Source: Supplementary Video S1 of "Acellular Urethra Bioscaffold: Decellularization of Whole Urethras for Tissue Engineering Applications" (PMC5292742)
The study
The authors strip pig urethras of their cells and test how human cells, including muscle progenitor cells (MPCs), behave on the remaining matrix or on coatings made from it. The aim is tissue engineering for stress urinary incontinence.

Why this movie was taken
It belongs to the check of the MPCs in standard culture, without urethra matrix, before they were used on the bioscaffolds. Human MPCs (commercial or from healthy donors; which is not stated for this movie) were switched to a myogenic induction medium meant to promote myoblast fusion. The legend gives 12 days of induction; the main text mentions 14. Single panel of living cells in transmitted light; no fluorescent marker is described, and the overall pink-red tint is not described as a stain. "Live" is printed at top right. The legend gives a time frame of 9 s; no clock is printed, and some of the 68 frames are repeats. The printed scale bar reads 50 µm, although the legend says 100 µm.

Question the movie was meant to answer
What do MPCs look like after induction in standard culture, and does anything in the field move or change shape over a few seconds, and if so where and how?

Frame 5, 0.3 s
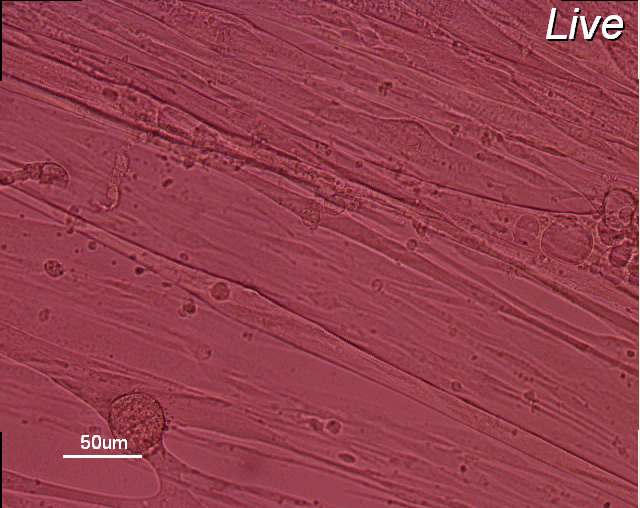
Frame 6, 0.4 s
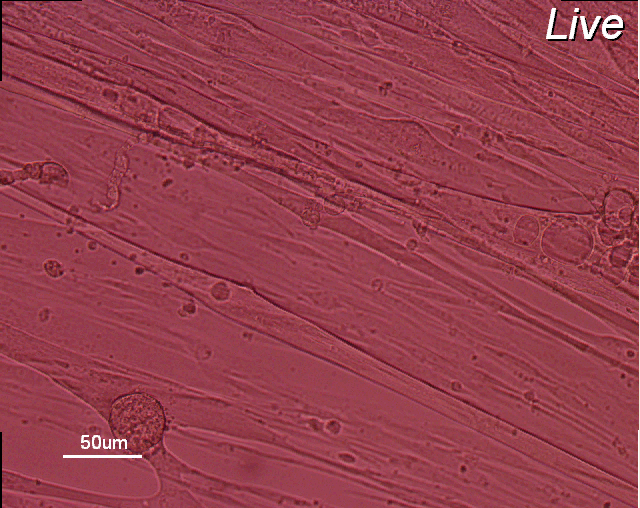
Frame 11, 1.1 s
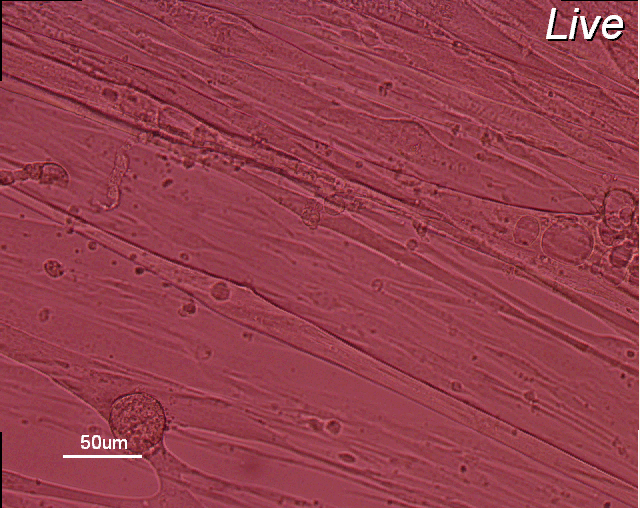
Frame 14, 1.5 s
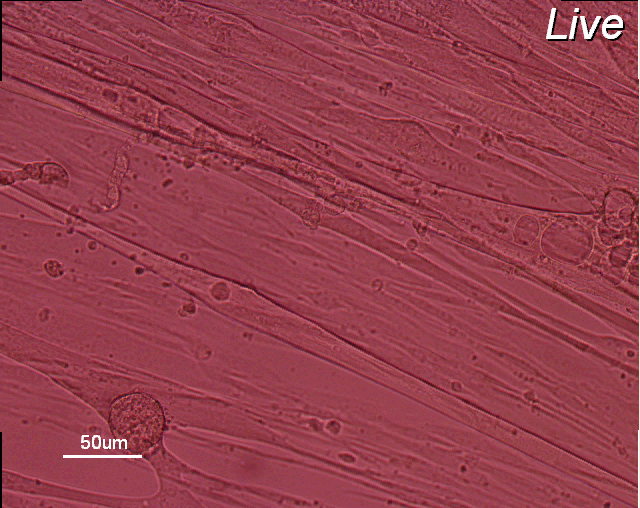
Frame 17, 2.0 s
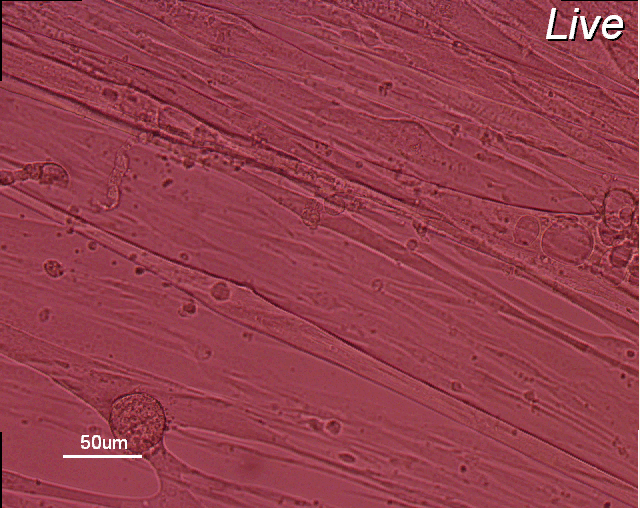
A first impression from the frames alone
One nerve-free human strap cell twitches eleven times in about nine seconds. The frames show the kink sliding about 2 to 5 µm (by the printed bar) along the cell and back, eleven times, on average about every 0.8 s, while the round body over it and nearby debris stay still. The background mentions neither contraction nor stimulation. Cultured human myotubes without nerves typically do not contract spontaneously [PMC7909653], although some media allow it [PMC11371365]. Inference: this cell has working excitation-contraction coupling and a membrane that reaches threshold by itself. Fusion and sarcomeres are not shown, and an attached cell outside the field could be pulling.

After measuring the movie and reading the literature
Lab-grown human muscle fibre twitches by itself
In one filmed dish with no nerves described, one long human muscle cell visibly jerks along its length and back at least eleven times in nine seconds, which the paper itself reports as spontaneous contraction.

What cannot be tested comes first. This is one strap, in one field, in the paper's only movie. There is no uninduced culture, drug block, calcium or voltage signal, stain of this cell, or view of its ends.

The movement is real. The strap jerks along its own axis eleven times while the round body lying over it, debris and nearby nuclei show only slow sub-pixel drift. The kink moves 2.2 to 7.9 px, or 1.4 to 5.0 µm by the printed bar and twice that if the legend's 100 µm is correct. The count is 11 at a low threshold, 9 at the strictest; intervals are irregular, averaging 0.75 s. With only 50 distinct images, short twitches may be missed. Texture at x=325-340 moves about 5 px in 5 of 5 contractions and none in 3 of 3 relaxed pairs.

Is this strap itself shortening? I ran a further test on small steps. In 14 of 14, motion present mid-strap fades to within 0.6 px of zero by x=464, but smoothly and with good matching throughout in only 3. Still objects over or under the strap could mimic the fade, and two steps contain frozen codec blocks. Against it, the far right reads rightward motion in 5 of 5 large steps, along nearly featureless edges. A pull from outside therefore stays possible, at about 20%. Also, other fibres are not perfectly still: they move 0.2 to 0.5 px in phase with the strap, most simply by passive transmission.

The best explanation is spontaneous twitching of a differentiated human myotube. Excitation-contraction coupling and self-excitation are inferred, not shown.

It is not new. The first reader's background omitted contraction, but the source states that MPCs "spontaneously contracted after 14 days of myogenic induction (Supplementary Video S1)", and the legend that after 12 days "MPCs started to contract". Fusion and muscle markers appear in sister cultures in Figs S7 and S8, though MyHC on polystyrene is faint in Fig. 6. Figs 3, 4 and 5 and S9 to S11 show no twitching data.

The literature agrees. Human myotubes without nerves typically stay quiet (PMC7909653), yet spontaneous contraction is reported with IGF1 and in an earlier protocol (PMC11371365), and mouse myotubes contract without nerves (PMC6190753).

What remains new is a set of numbers for one cell. Intervals tend to shorten (rho -0.69, p about 0.02, ten intervals, picked afterwards), too thin for a claim.

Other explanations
1. Pull from an attached contracting cell or strap part outside the field (about 20%). For: ends unseen; possible rightward motion at the far right. Against: motion appears to fade within the strap in 14 of 14 small steps, with the overlay caveat.
2. Stage, focus or flow artefact (<1%). Against: debris, nuclei and round body show only slow drift.
3. Codec or duplicate frames as cause (<2%). They distort timing and freeze blocks but cannot make reversible motion confined to one strap.
4. Undescribed electrical pacing (about 3%). Against: irregular intervals (CV 0.36) and the text says spontaneous.
5. Several myotubes firing together, in addition to the strap (about 10-15%; not exclusive of the others). For: in-phase motion of other bundles. Against: it is under a tenth of the strap's motion with no better correlation at a lag of one image, as passive transmission would give.

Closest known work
PMC5292742 (source, opened): nearest; reports the same event from the same movie. Left over: only counts, intervals and displacement.
PMC11371365 (opened): spontaneous contraction of human myotubes without neurons, frequent only with IGF1 in serum-free medium; also cites Guo et al. for spontaneous contraction of primary human myotubes. Differs in medium.
PMC7909653 (opened): human myotubes without neurons typically do not contract; innervated ones do. "Typically" allows exceptions.
PMC6190753 (opened): primary mouse myotubes spike and contract without nerves; reviews intrinsic calcium and membrane oscillations. Differs in species.
PMC5760720 and PMC4672046 (abstracts only): spontaneously contracting myotubes from human pluripotent cells. PMC5095645 (abstract only): spontaneous action potentials in contracting rat myotubes.

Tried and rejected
Global drift or focus shift as cause: rejected. Delay between strap and upper bundle: lagged correlations lower than zero lag, so none claimed. Whole-strap strain from large steps: rejected at x=370-430 and x>545, where matches fell as low as 0.51 and jumped from -13.5 to +14.7 px. Small steps were then run as the missing test; even there, matching slipped at x=392-410 in the 12 to 14 step (-6.8 px) and dipped below zero at x=374-392 in 50 to 48. First tracker gave false negative vesicle displacements; template matching gave +3.8 to +5.5 px in 5 of 5 pairs.

